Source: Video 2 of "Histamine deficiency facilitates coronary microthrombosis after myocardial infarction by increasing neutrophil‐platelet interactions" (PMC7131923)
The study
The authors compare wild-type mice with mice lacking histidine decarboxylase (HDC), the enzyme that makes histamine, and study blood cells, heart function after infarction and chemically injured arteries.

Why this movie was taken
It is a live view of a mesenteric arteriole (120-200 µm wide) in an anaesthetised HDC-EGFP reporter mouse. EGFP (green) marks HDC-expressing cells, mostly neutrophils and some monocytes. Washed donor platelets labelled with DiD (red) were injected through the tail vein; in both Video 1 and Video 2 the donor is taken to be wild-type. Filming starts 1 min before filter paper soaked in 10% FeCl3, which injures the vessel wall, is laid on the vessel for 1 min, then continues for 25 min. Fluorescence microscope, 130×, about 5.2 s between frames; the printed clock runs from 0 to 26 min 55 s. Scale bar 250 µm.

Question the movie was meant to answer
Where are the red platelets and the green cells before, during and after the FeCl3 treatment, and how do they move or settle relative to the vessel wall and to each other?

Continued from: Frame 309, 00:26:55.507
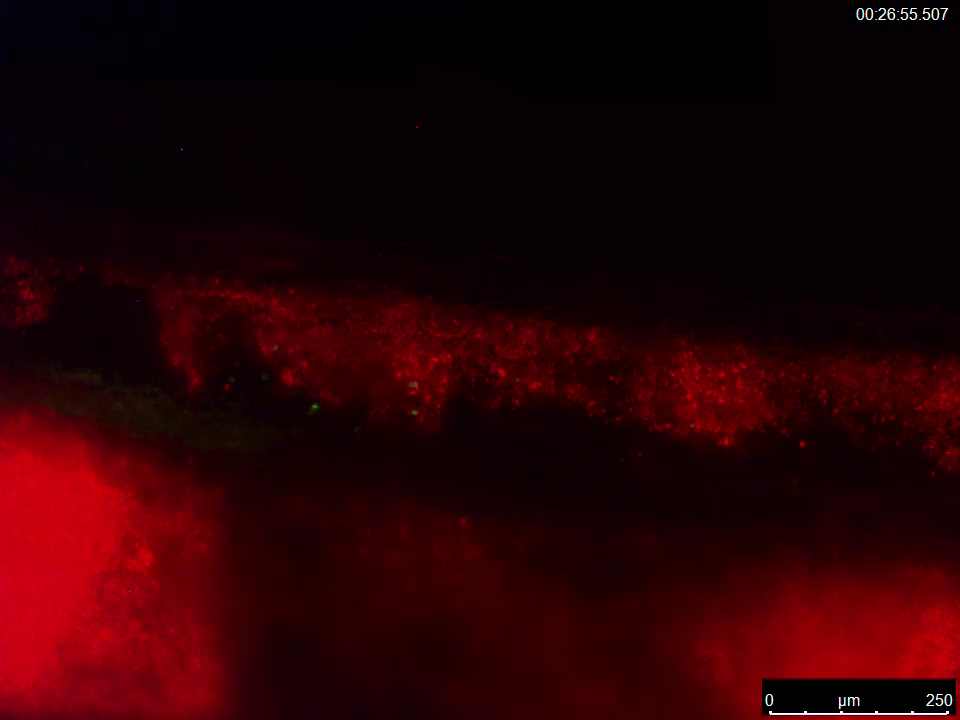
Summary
Intact endothelium keeps platelets from sticking. In other FeCl3 studies, injury removes this protection, platelets adhere and recruit more through ADP, thromboxane A2 and thrombin, and activated platelets can capture neutrophils by P-selectin. Here the uninjured vessel held several stationary HDC-EGFP cells and no DiD-platelet aggregate (0:00–0:57), while faint HDC-EGFP bodies shifted from frame to frame beside it, probably in a companion vessel. The view was dark from 1:02, probably under the paper, and the vessel reappeared by 2:05. Small deposits were attached by 2:38 but stayed sparse for about six minutes, while the two bright HDC-EGFP cells then in view faded in place. From 9:22 platelets accumulated quickly along one luminal edge, forming a speckled band by 11:01; the densest cluster reached the opposite wall in projection by 13:07. Neutrophil-sized HDC-EGFP cells appeared from 11:44, with further arrivals until 21:52. The clot then kept its shape to 26:55, while platelet-rich material beside the vessel slowly shifted. DiD-poor pockets persisted, so full occlusion is unproven.

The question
The movie answers it partly. Before injury, no DiD aggregate is visible and the bright HDC-EGFP cells lie still in or around the vessel (0:00–0:57). During treatment the lumen is hidden (1:02–2:00), so first adhesion is missed. Afterwards platelets stick as scattered deposits (2:38), then build anchored clusters mainly along one wall (11:06) that extend across the projected lumen (13:07, 19:51). Small HDC-EGFP cells settle from 11:44, among or beside clusters and along the opposite, DiD-poor side. One creeps about 27 µm along the clusters in 16 s before stopping; most stay put, though some are lost or fade in place (14:10–26:55). Direct platelet–leukocyte binding, fast rolling and depth cannot be resolved at 5.2 s intervals in one plane, and fading EGFP hampers cell counts.

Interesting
Leukocytes begin to lodge more than two minutes into the platelet surge, while the clot is still growing, and several sit in DiD-poor pockets. Endothelium, fibrin or unlabelled host platelets may hold them, or stalled blood may trap them. The lag is fairly certain for detectable cells; the anchor is unknown. Label all platelets, fibrin and Ly6G, block P-selectin or PSGL-1, and image confocally with a flow tracer.

The early HDC-EGFP cells lose signal in place within minutes of injury. Iron or acid may quench EGFP, or damaged membranes may leak it; bleaching and defocus could contribute. The loss is clear, its cause uncertain. Test with an iron-insensitive second reporter, a membrane-integrity dye, and uninjured or no-iron controls under equal light.

A dense DiD-platelet mass beside the arteriole creeps and leaves a speckled fringe (18:11–26:55). Injury may have slowed flow and started thrombosis in a companion vessel. Its movement independent of the clot is fairly certain. A companion vessel is likely, because HDC-EGFP bodies appear to travel in the same zone before injury and another recording from this study shows a wide vessel filling with DiD beside the arteriole. Map it with a plasma dye, an endothelial label and optical sectioning, with flow measured before and after injury.

